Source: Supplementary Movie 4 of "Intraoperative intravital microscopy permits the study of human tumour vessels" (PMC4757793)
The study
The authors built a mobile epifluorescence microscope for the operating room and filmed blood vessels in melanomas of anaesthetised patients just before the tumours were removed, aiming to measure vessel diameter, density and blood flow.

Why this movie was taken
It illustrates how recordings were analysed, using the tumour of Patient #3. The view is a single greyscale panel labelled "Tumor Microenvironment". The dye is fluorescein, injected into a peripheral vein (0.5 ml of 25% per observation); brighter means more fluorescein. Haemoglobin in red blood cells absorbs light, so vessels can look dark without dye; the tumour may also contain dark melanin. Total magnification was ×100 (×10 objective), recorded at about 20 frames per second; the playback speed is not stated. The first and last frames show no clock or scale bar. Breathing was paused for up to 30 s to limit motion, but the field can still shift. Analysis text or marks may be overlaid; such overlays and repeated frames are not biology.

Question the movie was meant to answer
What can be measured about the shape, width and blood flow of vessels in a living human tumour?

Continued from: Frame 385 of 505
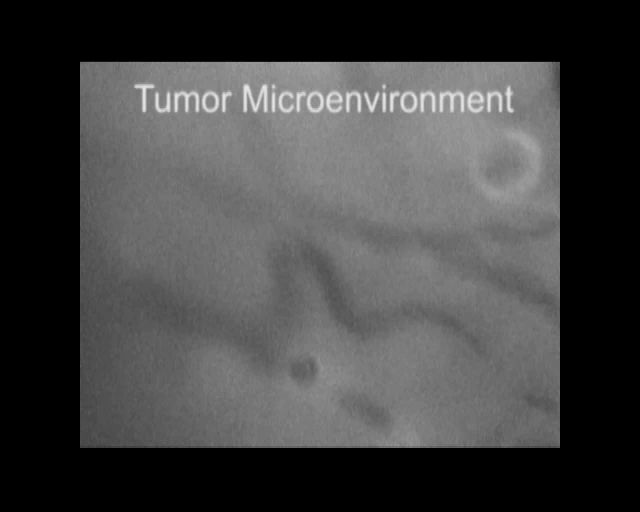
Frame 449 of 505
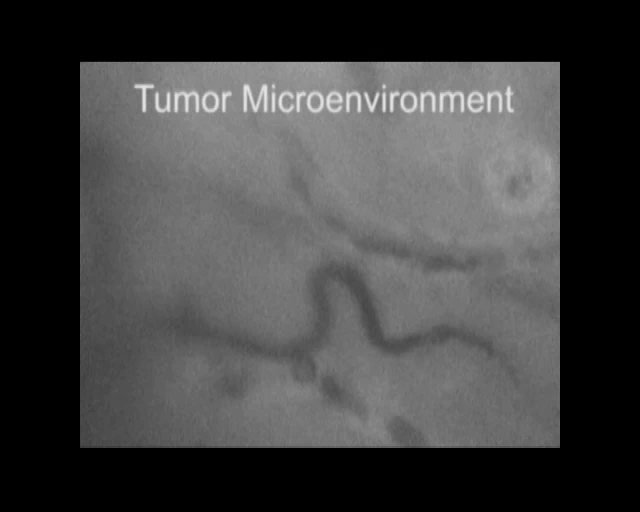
Red cells keep passing through the 46 µm vessel as a broken train, with packed clumps separated by paler gaps. Once focus allows clumps to be followed, each moves away from the hairpin's lower bend and is replaced by another from upstream, at about 0.2 mm/s by the authors' bar and the slowed clock. Tissue drift would carry the hairpin and clumps together, so this shows that flow continues in the same direction. Some gaps are slightly brighter than the tissue beside the vessel, as plasma carrying fluorescein would be, though halos around defocused clumps could look similar.

The widest vessel still flows toward its fork, at nearly 0.3 mm/s, and a narrow beaded track is clearer where it meets the vessel near the apex. The upper arm fades and darkens again as red-cell trains reach it, while the lower arm stays much the same. Red-cell supply therefore varies in the upper arm; the steadier lower arm may lie at another depth.

The hairpin blurs almost away, then returns with its dark column intact through both limbs, confirming that its fading was defocus, not emptying. With the loop sharp, its outer end still tapers, so the vessel narrows or dives there. Nothing travels along its column, although clumps in both neighbours can be followed.

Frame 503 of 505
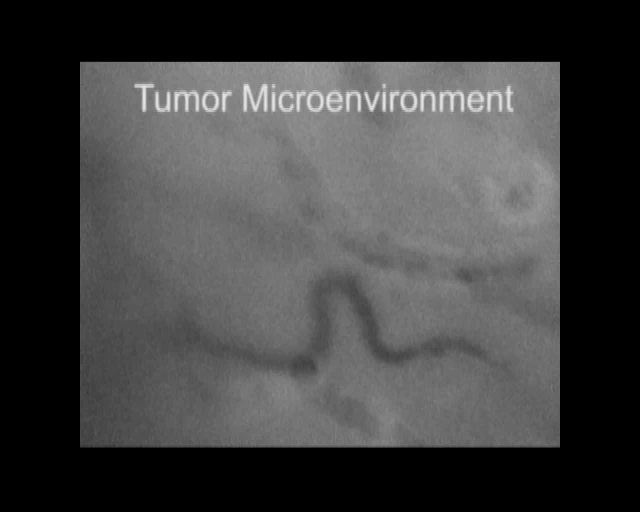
Red cells still pass through both wider vessels as the recording ends, in trains that keep the same direction. In the 46 µm vessel, successive clumps enter below the hairpin's near limb, pass the lower bend and move off downstream at about 0.2 mm/s; the dark spot on the lower bend is again the stationary speck. In the widest vessel, a pale gap between two dark stretches moves from near the apex to the fork at about 0.3 mm/s, probably plasma with few red cells. The upper arm of the fork pales and finally darkens as trains reach it, while the lower stays pale and fairly steady.

The hairpin keeps its dark column, with no gap or moving boundary, even when its loop is sharp and both neighbours show traceable movement. That favours stasis, though gap-free flow would look similar.

Together, the movie shows that width, branching and tortuosity can be measured in a living human tumour, and red-cell direction and speed where clumps are traceable. It also shows that an open vessel need not be a demonstrably perfused one. Drug delivery was not tested: no lumen was seen filling evenly with bright plasma.

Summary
This melanoma field is supplied by neighbouring microvessels of unequal width, and red-cell absorption reveals their contents; no lumen visibly filled with bright fluorescein. Playback speed is unstated, so I give times as frames. In frames 1–97, the authors assign widths of 23 µm to the hairpin vessel and 71 and 46 µm to its neighbours, largely on a held image. In frames 104–119, red-cell clumps move steadily one way through both wider vessels. The authors call these vessels functional and the hairpin non-functional (frames 119–201), on a second held image. Frames 228–244 replay 104–118; the recording continues from frame 245. In slowed playback (about frames 282–405), they time a clump in the 46 µm vessel from 0.000 to 0.307 s over a marked 100 µm, about 0.33 mm/s. Tissue then lurches and focus changes, but trains keep the same direction to frame 503. The hairpin's column stays dark and untraceable throughout, compatible with stasis or with dense, gap-free flow.

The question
Partly answered. Shape is clear: a tortuous hairpin, a probable fork in the widest vessel (frames 283–375), and an upstream part of the 46 µm vessel that crosses or joins the hairpin's outer end (frames 245–273). Width is given at one site per vessel (frames 15, 39, 41), but the three marks and the 100 µm bar imply different scales, and dark contrast probably reports the blood column rather than the wall. Flow is shown in both wider vessels. Against the hairpin, and by the authors' bar and slowed clock, clumps average about 0.2 mm/s in the 46 µm vessel and nearly 0.3 mm/s in the widest (frames 104–119, 245–282, 424–503). The authors' single timing is higher, perhaps because its end mark lies ahead of the clump's trailing edge. The hairpin's non-functional label is their judgement; the frames favour stasis but do not prove it. Dye delivery and leakage were not shown, nor was vessel density. In the study's Patient #1 recording, several lumens become bright while one stays dark, a clearer test than this movie offers.

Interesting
1. The hairpin stays open and filled with red cells without traceable flow (frames 1–503), although clumps stream past its outer end. It could be a stagnant side loop, with its cells deoxygenated, or carry dense flow. Confidence: high that no movement is traceable, moderate for stasis. Test: image faster with sparsely labelled red cells, watch a dye bolus arrive, and measure haemoglobin saturation.

2. The upper arm of the widest vessel's fork darkens and pales as trains reach it, while the lower arm hardly changes (frames 283–503). Red cells may divide unevenly, making oxygen supply patchy, or the lower arm may be a deeper, separate vessel. Confidence: moderate for the upper arm's changes, low for the cause. Test: record several focal planes, tracking red cells and plasma dye in each arm.

3. Red cells travel in clumps in wide vessels (frames 104–119, 245–503), possibly because low shear promotes aggregation or branches supply blood of uneven cell content. Confidence: high for clumping, low for cause. Test: compare clump size with shear rate and with normal skin vessels, and measure the patient's red-cell aggregation in blood samples.

